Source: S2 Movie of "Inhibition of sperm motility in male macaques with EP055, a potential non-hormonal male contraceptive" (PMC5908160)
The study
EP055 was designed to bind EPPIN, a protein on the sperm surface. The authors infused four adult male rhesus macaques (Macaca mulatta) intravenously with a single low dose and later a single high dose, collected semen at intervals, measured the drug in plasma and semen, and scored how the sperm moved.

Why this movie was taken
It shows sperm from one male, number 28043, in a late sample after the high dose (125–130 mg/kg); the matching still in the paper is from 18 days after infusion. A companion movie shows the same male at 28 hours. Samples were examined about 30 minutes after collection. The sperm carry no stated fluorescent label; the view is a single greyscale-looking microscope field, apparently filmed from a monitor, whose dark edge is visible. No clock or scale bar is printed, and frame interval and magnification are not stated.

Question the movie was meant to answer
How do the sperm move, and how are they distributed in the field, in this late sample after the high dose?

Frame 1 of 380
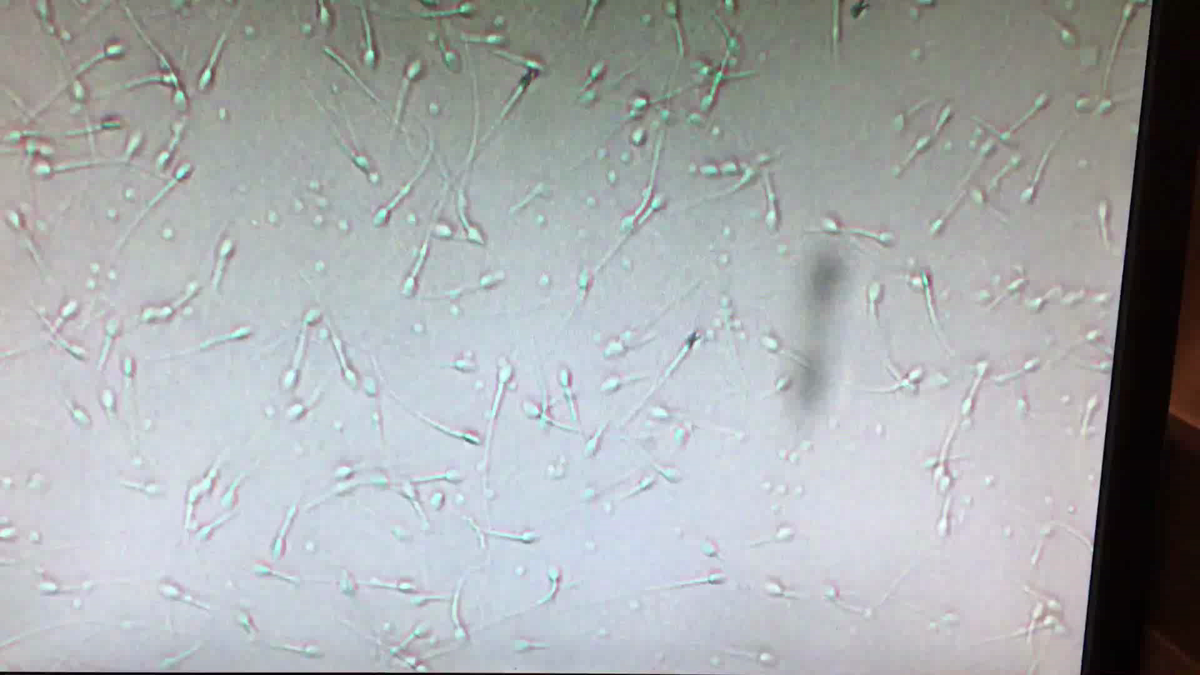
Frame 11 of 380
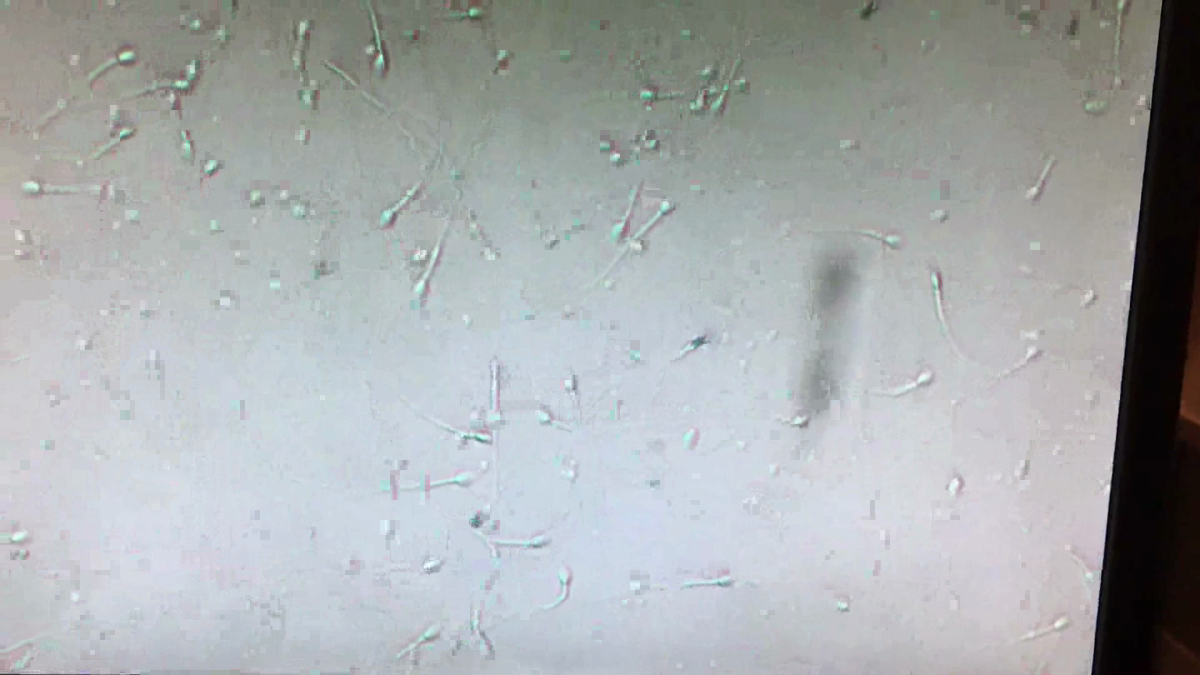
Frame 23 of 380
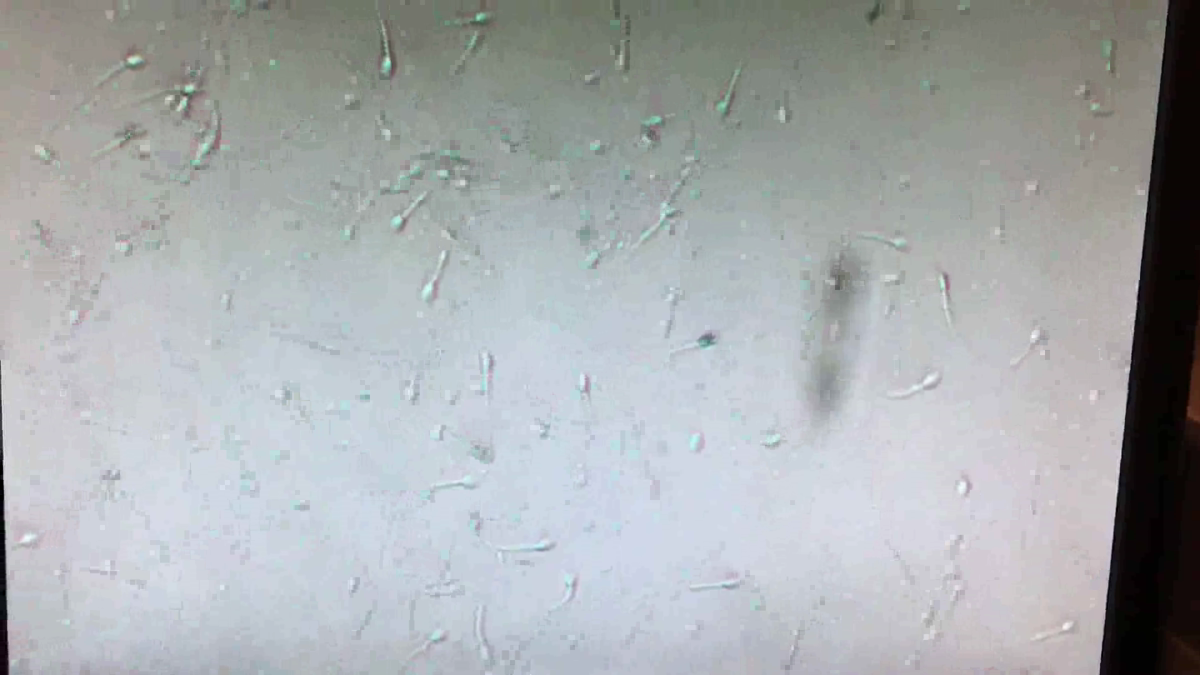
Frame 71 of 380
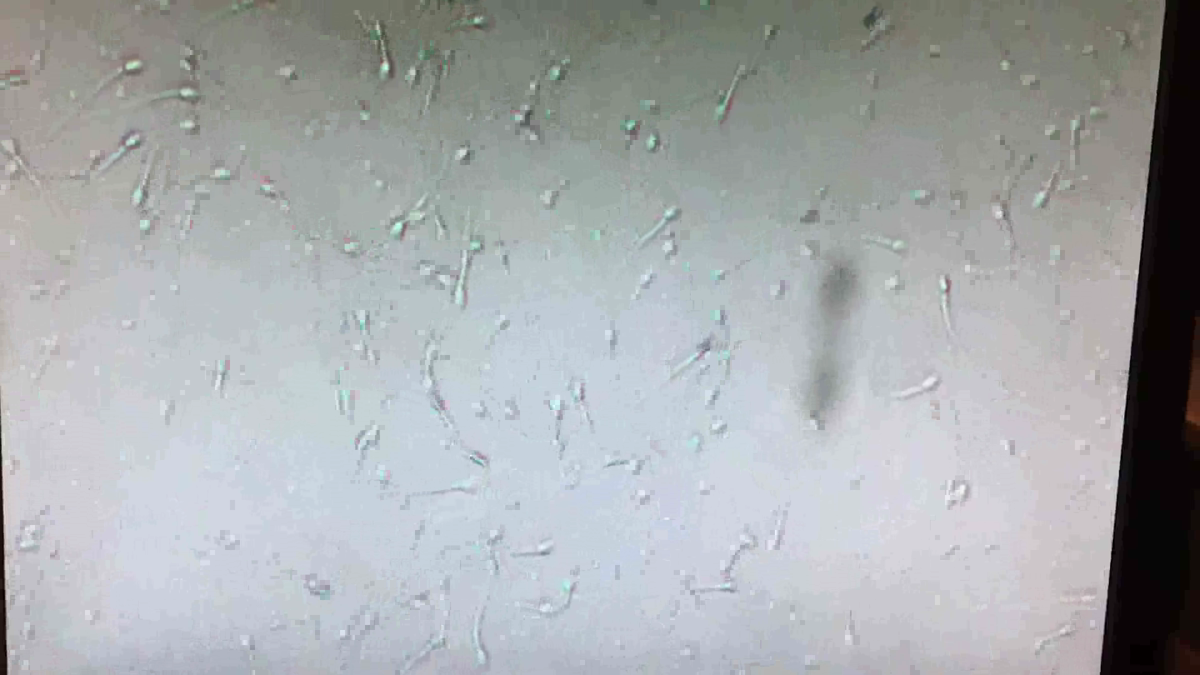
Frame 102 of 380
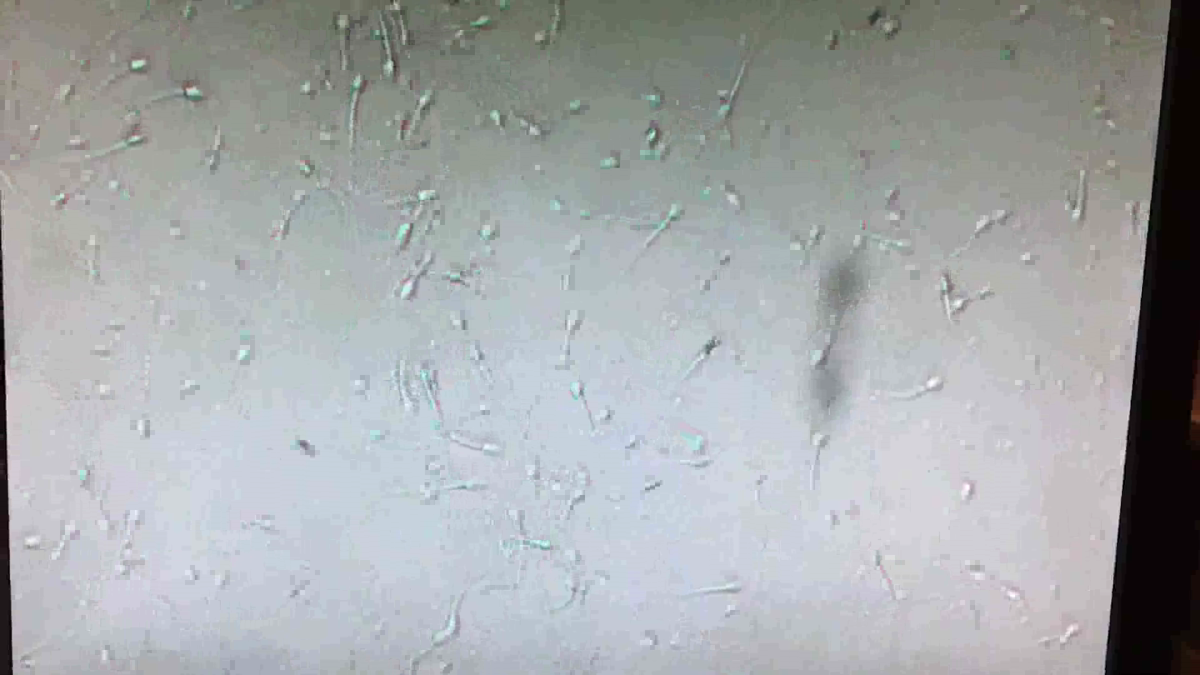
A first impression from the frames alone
A sperm held by its head slowly swings its flagellum back and forth, and may also tip in depth. Seen: the head holds its place, apart from shared drift, while the tail goes from nearly level (about frames 22-33, 224-241, 336-347) to steep (about 71-83, 276, 369) and back. The cell looks short and dark-headed when level, and longer with more visible tail when steep. Two other anchored sperm keep nearly constant angles. Inference: the changing apparent length suggests the cell precesses in three dimensions around a head tether, rather than pivoting only in the plane. Known: an asymmetric beat can turn a head-tethered sperm. A weak, biased beat would mean some 'still' sperm are alive, so counting anchored cells as immotile would overstate arrest. Nudges from passing cells and compression erasing the tail remain possible.

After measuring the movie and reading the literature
Some stuck sperm slowly swivel about their heads
In a recovered monkey semen sample, one sperm stuck by its head swivels back and forth through roughly 60 degrees, as do two of 21 other stuck sperm to some extent; whether they drive this themselves or are pushed by neighbours cannot be told, and the apparent tipping in depth is not established.

What is missing comes first: no beat was resolved, no viability dye or killed tethered control exists, and there is one focal plane. So the cause of this movement is untested.

A sperm stuck by its head can still be alive: a biased beat would turn it around the attachment. The first reader proposed this for one dark-headed sperm in a recovered sample and added that it may tip in depth.

The swing is real. With the film stabilised, the head stays within about 10 pixels while the tail moves between about 176 and 111 degrees with several reversals. Its smoothed range is 57 degrees, against 8-14 in eight well-tracked fixed sperm. In this cell the head axis turns with the tail (rho 0.80), so the whole sperm swivels. Of 22 anchored sperm measured, three swing, one of those by eye only, eleven are fixed and eight are unclear. No rhythm is established.

The depth claim is not established. The tail looks longer when steep, but most fixed steep sperm also look longer than level ones, and length is the same on outward and return legs. Against my preference for a planar swivel, the head darkens when level and is slightly darker, by 3-6 grey levels, on the way to level in all three matched bins. Roll or tilt stays possible.

Drive is close to an even call. Turning is unrelated overall to swimmer activity nearby and to 13 fast turns as a group, which favours self-drive. But three of those turns came at busy moments, the index is crude, contacts are visible, and one fixed cell showed a relation to activity. Outer-tail jitter exceeds that of eight fixed cells; inner-tail jitter does not. I give active drive about 50% and passive pushing about 40%.

In six cells viewed by eye in the 28-hour movie, no clear large swivel was seen.

The source paper describes no such movement in what was read, but scores 'some movement, absence of forward progression' apart from static sperm. That stuck sperm are miscounted as immotile is therefore not shown. Head-tethered turning is known in human sperm at 0-0.5 Hz and in mouse sperm, with non-spinning neighbours and reversals. This is an ordinary macaque example, at low resolution. High-speed imaging with a viability dye and killed controls would settle the drive.

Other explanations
1. Passive swivel of a loosely attached, perhaps dead, cell pushed by swimmers or flow: about 40%. For: dense swimmers, visible contacts, three fast turns at busy moments; fixed cells may simply be stuck harder. Against: no overall relation to local activity, with the crude index above.
2. Three-dimensional precession or roll, with either drive: about 20%. For: the head darkens when level (-62 to -81 grey levels); in all three matched angle bins it is 3-6 levels darker on the way to level than back (-68/-64, -80/-74, -84/-81), a small loop not tested for significance; fixed level cells often have bright heads; another swinging cell darkens similarly. Against: length is the same both ways (46/45, 42/41, 37/36 px) and fixed cells show a similar length-orientation trend.
3. Camera motion, drift or tracking: under 3% (fixed cells 8-14 deg).
4. Compression making the angle change: under 3%; head and tail turn together over tens of frames. Compression does shorten tails after frame 1.
5. Strobing of a fast beat: about 3%; the head axis turns too, and displayed frames change unevenly.

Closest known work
Nearest: PMC5680276 (passages opened): human sperm tethered by the head revolve around the tether at a smoothly varying 0-0.5 Hz. Same: held head, slow whole-cell turning. Different: human, beat resolved; here macaque, back-and-forth, beat not resolved.
PMC4354980 (passages opened): mouse sperm attached at the base of the head spin or do not spin, and reverse when the head flips after brief release. Same: turning and non-turning attached cells, reversal. Different: mouse; no flip shown here.
PMC10729817 (passages opened): contrast inversion of rotating free human sperm heads; bears only on the dark-head cue.
PMC5908160 (source, opened).
PMC8159377 (abstract only): beating of tethered mouse sperm.
Left as new: only a macaque example with repeated reversals within a limited arc.

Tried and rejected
Unconstrained head tracking lost the cell; replaced by a windowed search. Periodicity: not above AR(1) noise. Collision timing: no overall relation, but crude. Tail length as a depth cue: not usable. Head darkness: a small unexplained loop remains. Resolved beat: not shown. Automatic angles for the second dark-headed cell are unreliable (a check by eye only), so its correlations in a check (r -0.38 and 0.20) are not used. First version of this report misquoted one steep-cell tail length (55 px; it is 44) and did not report the darkness loop or the inner-tail jitter.

